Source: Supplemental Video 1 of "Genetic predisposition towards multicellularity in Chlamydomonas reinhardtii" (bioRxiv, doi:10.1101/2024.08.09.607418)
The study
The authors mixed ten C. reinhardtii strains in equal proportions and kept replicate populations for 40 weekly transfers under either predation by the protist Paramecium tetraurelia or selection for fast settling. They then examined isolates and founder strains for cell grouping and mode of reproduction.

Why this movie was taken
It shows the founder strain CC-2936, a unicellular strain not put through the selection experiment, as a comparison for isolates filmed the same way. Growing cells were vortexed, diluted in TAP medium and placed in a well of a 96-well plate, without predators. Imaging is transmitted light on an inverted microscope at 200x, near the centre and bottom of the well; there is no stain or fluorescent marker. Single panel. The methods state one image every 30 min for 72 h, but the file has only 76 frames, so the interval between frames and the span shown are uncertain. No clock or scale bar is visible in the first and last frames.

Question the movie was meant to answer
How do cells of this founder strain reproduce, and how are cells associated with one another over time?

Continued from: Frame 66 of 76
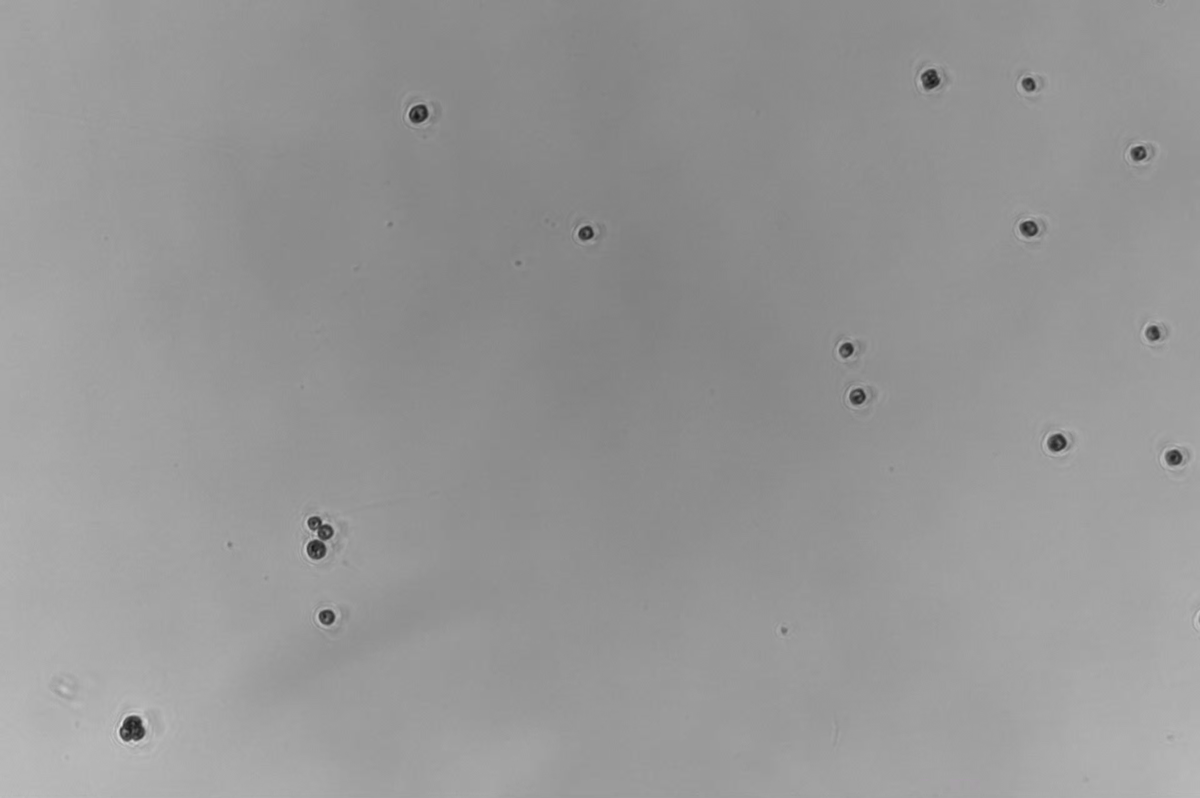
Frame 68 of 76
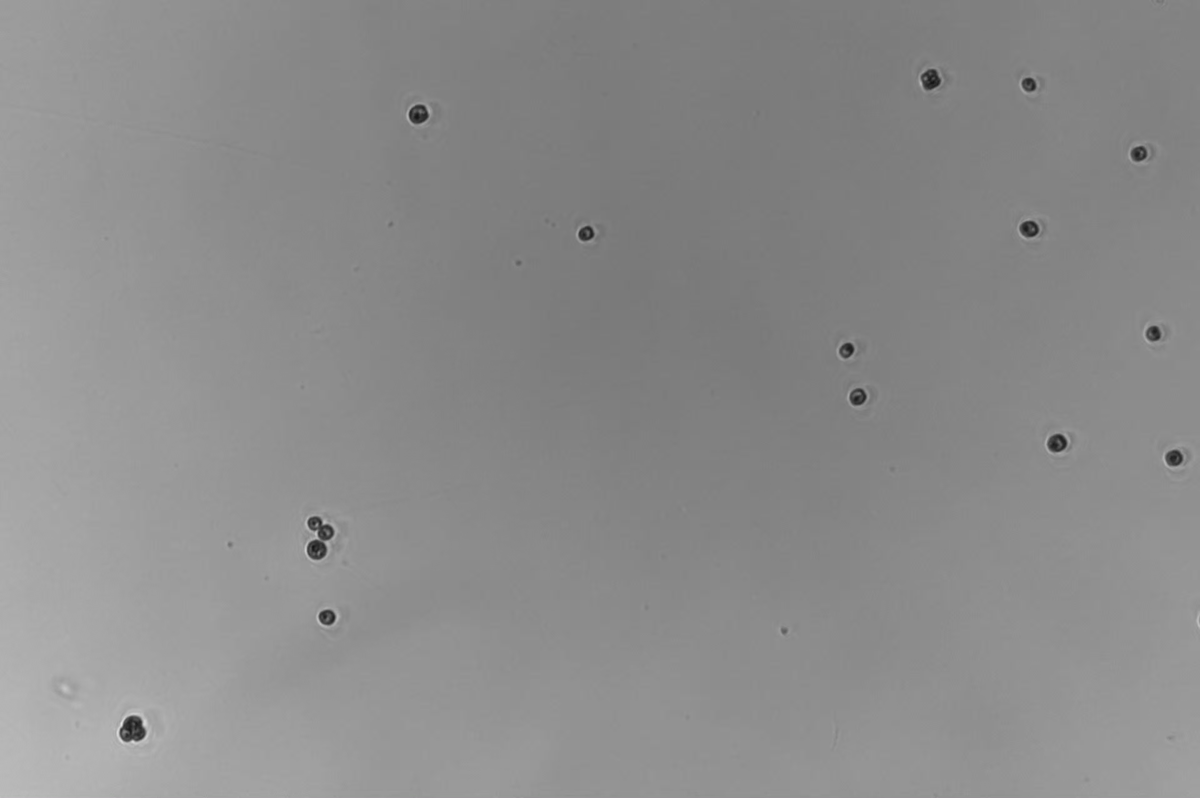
The algae hold their attachments over these two intervals: all sixteen bodies keep their places, none leaves and no newcomer lands. The recently cleaved mother at the upper right keeps her squarish, four-part form, with the internal boundaries a little plainer by frame 68. Every cell is slightly crisper in that frame, so a small focus change may explain the added clarity. The persistence of the partitions is still useful, because it makes brief rotation a less likely cause and supports about four daughters held inside one wall. They are probably finishing their own walls and flagella before hatching, but neither can be resolved.

The lobed first settled cell likewise releases no daughter, so its delay continues, while the loose trio stays in contact without gaining or losing a cell. The other single cells show no clear cleavage. They have been enlarging steadily until now, as in G1, but two intervals are too few to separate further growth from the focus change.

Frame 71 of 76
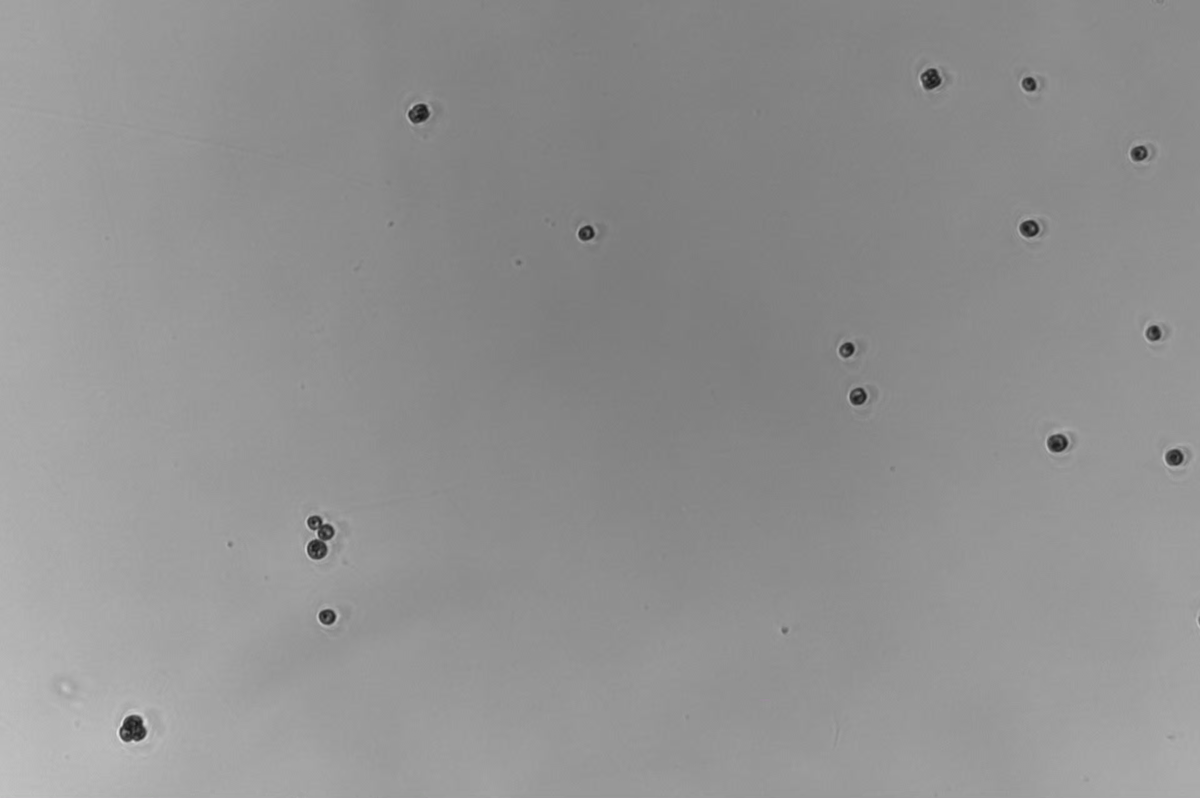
A third settled mother now appears to be cleaving where she sits. The large cell at the upper left is round and single-bodied in frame 68, looks notched and two-part by frame 69, has a deep cleft in frame 70, and is blocky and lobed by frame 71, perhaps with more than two daughters. No neighbour joined her, and most single cells elsewhere keep their outlines, so division inside the mother wall is likelier than aggregation or a focus change, though rotation could add to it. The steps fit multiple fission, in which one cut quickly follows another without growth between, and it is a large cell that divides, as expected after a long G1; she had enlarged by about a third in outline area since frame 57.

The four-part mother at the upper right still holds her daughters, so hatching lags cleavage by at least several frames. The lobed first settled cell also releases none. All sixteen bodies stay attached and the trio is unchanged in make-up, so new multicelled bodies are arising here by division, while whether these daughters will separate remains open.

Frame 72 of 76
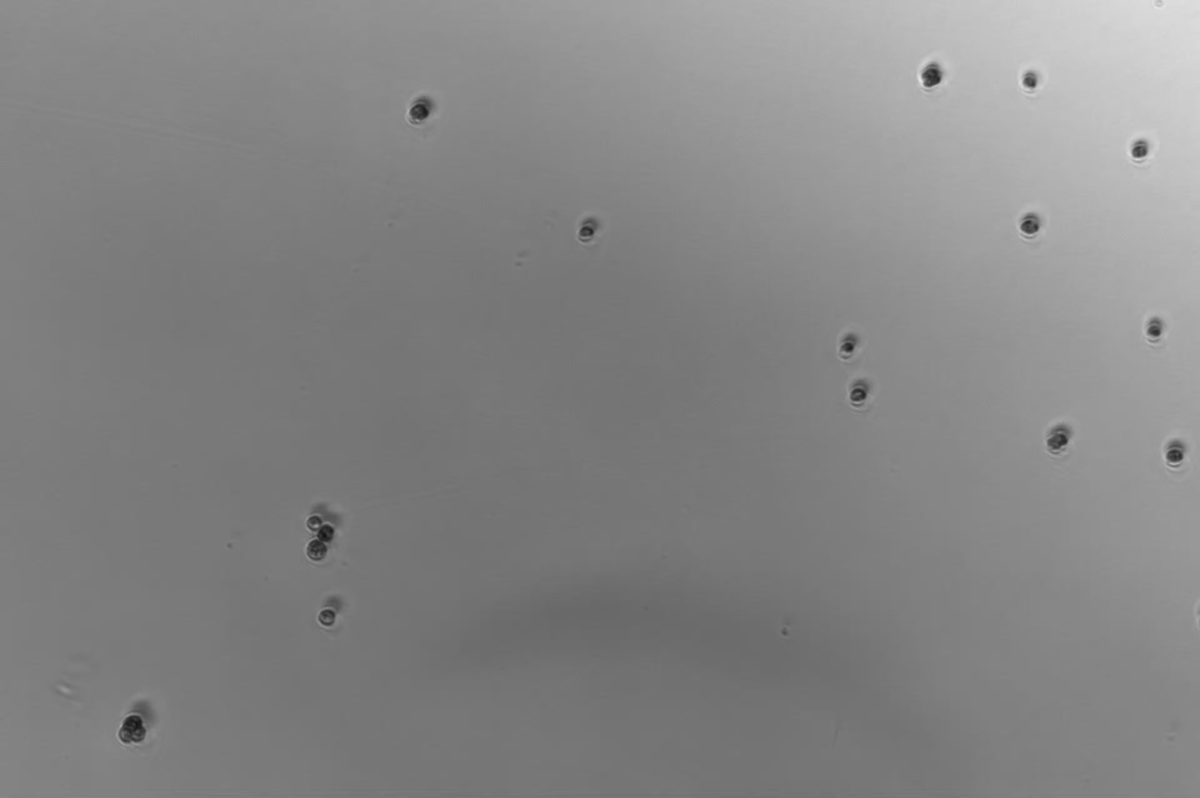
The algae stay attached, with all sixteen bodies in place, and a fourth large cell may be starting to cleave. The broad single cell at the lower right of the group, rounded with a clear centre in frame 71, now looks irregular and perhaps two-part, while most single neighbours under the same light still look like one compact body. No cell joined it, so early multiple fission is plausible. However, the illumination has become slanted, shading one side of every cell and doubling outlines, so the notch needs to persist before I count it as division.

The same light hides the internal boundaries of the mothers that cleaved earlier, so their loss of detail is not evidence of hatching. No daughter has left any of them, and the trio stays together. The abrupt change in background shading fits lid condensation or the meniscus better than algal growth overhead, which would deepen gradually.

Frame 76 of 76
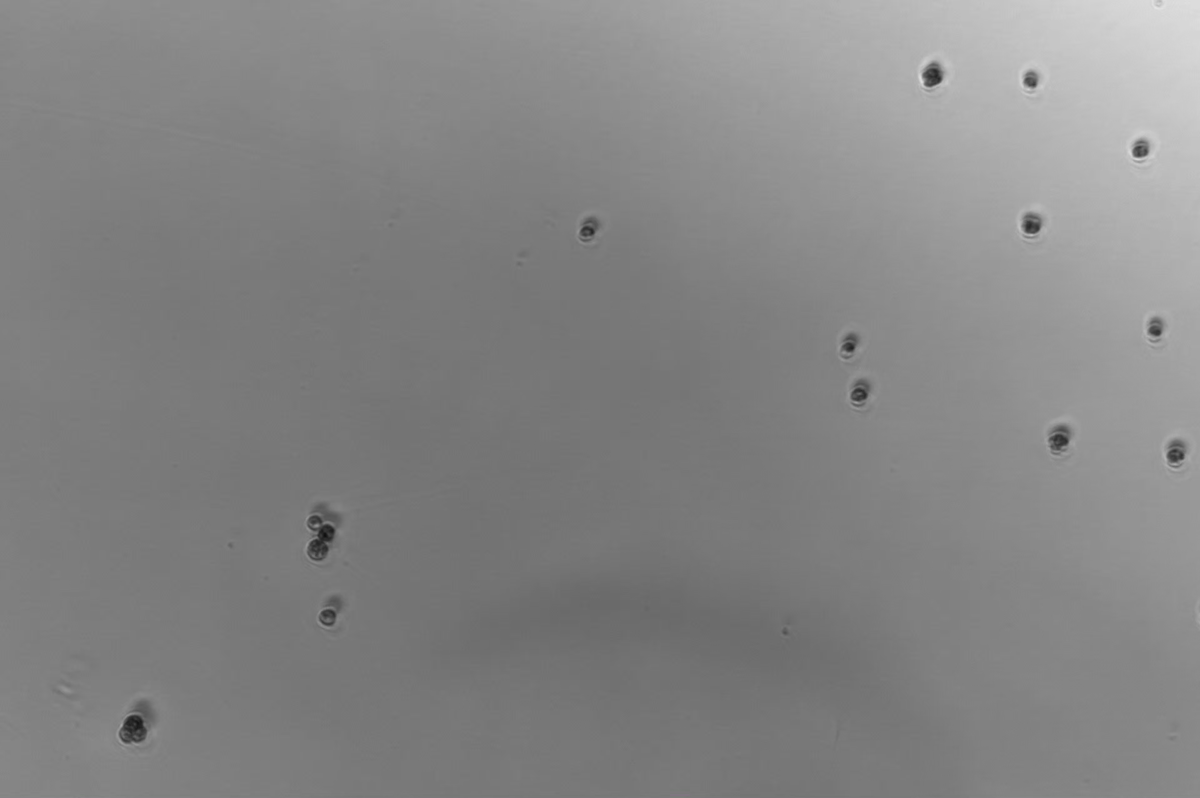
The upper-left mother has probably hatched, the best evidence in this movie that CC-2936 daughters separate after multiple fission. She was followed from a single round body. She stays compact and lobed through frame 73, then in frame 74 shifts and spreads into a broader group with at least two distinct dark parts, as daughters would when their enzyme digests the mother wall. By frame 75 nothing remains, so the daughters probably swam off. Their separation falls between images and no empty wall is resolved, so the group could instead have detached whole. Cleavage to loss takes about six frames, roughly 3 h at the stated spacing.

More large cells are entering division. The lower-right cell goes from two-part in frames 72–73 to several-lobed by frame 74 and stays so, which makes cleavage likely even under this slanted light. A single cell in the right of the group turns from smooth to irregular in frame 76, and one at the right edge becomes notched in frames 75–76; their neighbours do not change, so both may be starting to cleave.

The other fifteen bodies hold their places. The four-part mother and the lobed first settled cell still release no daughters, so hatching time varies widely, or fails in some. The trio, which formed by contact, persists.

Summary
CC-2936 lives here as separate, walled cells that come and go from the well bottom, grow there, and reproduce inside the mother wall. One cell is present in frame 1, then none until frame 22, when a single alga settles and stays (about 10.5 h at the stated 30 min spacing, which is uncertain; at that spacing 76 frames cover only about 37.5 h of the 72 h). It enlarges by about a quarter in outline area, cleaves in place in frames 33–34, and stays lobed and growing to the end. Others arrive one by one from frame 27, reaching seventeen bodies by frame 61. These are probably swimmers attaching, so the count does not measure growth, but the cells that stay do enlarge steadily. Turnover is brisk until about frame 52, then most cells stay. A cluster that arrives in frame 35 opens by frame 37 and is mostly gone by frame 42, leaving one body that grows and departs by frame 65. Two more large single cells cleave in place, from frames 62 (about 30.5 h) and 69. The later one spreads in frame 74 and is gone by frame 75, probably by hatching. A lower-right cell probably cleaves from frame 72, and two others may be starting by frame 76. Fifteen bodies remain.

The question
Partly answered. CC-2936 cells probably reproduce by multiple fission: frames 31–34, 61–66 and 68–71 show single large bodies becoming partitioned without a neighbour joining, and the second goes from two to three to about four parts. Separation afterwards is likely but was not caught directly. It is inferred from the cluster's breakup (frames 41–42) and the upper-left mother's loss (frames 73–75). Blurred lobed bodies above the focal plane in frames 43 and 48 show that groups also move in the medium, so whole-group detachment could explain either. Most bodies are solitary throughout, which fits a unicellular strain. In related work with strains evolved without predators, dividing cells likewise lost motility and passed through a transient cluster before releasing single motile cells (PMC6382799). Association takes two forms: packing of daughters inside a mother, and a contact trio assembled by arrival in frame 55. However, the first settled cell and the four-part mother still hold their daughters in frame 76, so release was not universal in this window.

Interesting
1. The first settled cell stays joined for about 42 frames after cleaving (roughly 21 h), while the upper-left mother disappears about six frames after cleavage begins. Its lobed body nearly doubles in outline area between frames 40 and 71, so the daughters probably resume growth without hatching, much like a palmelloid. Even a unicellular founder may sometimes fail to hatch, variation that selection could use. High confidence in the delay and growth, low in the cause. Test: wall and viability stains, added hatching enzyme, and longer imaging of many mothers.

2. The trio keeps its contact from frame 55 to 76, although its members arrived separately and seem unrelated. Each may adhere to the plastic rather than to its neighbours. Confident it persists; unsure what holds it. Test: gentle flow, non-stick wells, and mixed strains with different fluorescent labels.

3. Cells shift from brief visits to long attachment: nineteen departures in frames 41–52, but only three in frames 53–71 with more cells present. Flagellar adhesion, which blue light promotes in other work, or flagellar resorption before division could explain this. Confident in the shift, low in its cause, with one field and unknown illumination. Test: compare red and blue light, image flagella, and include adhesion mutants.

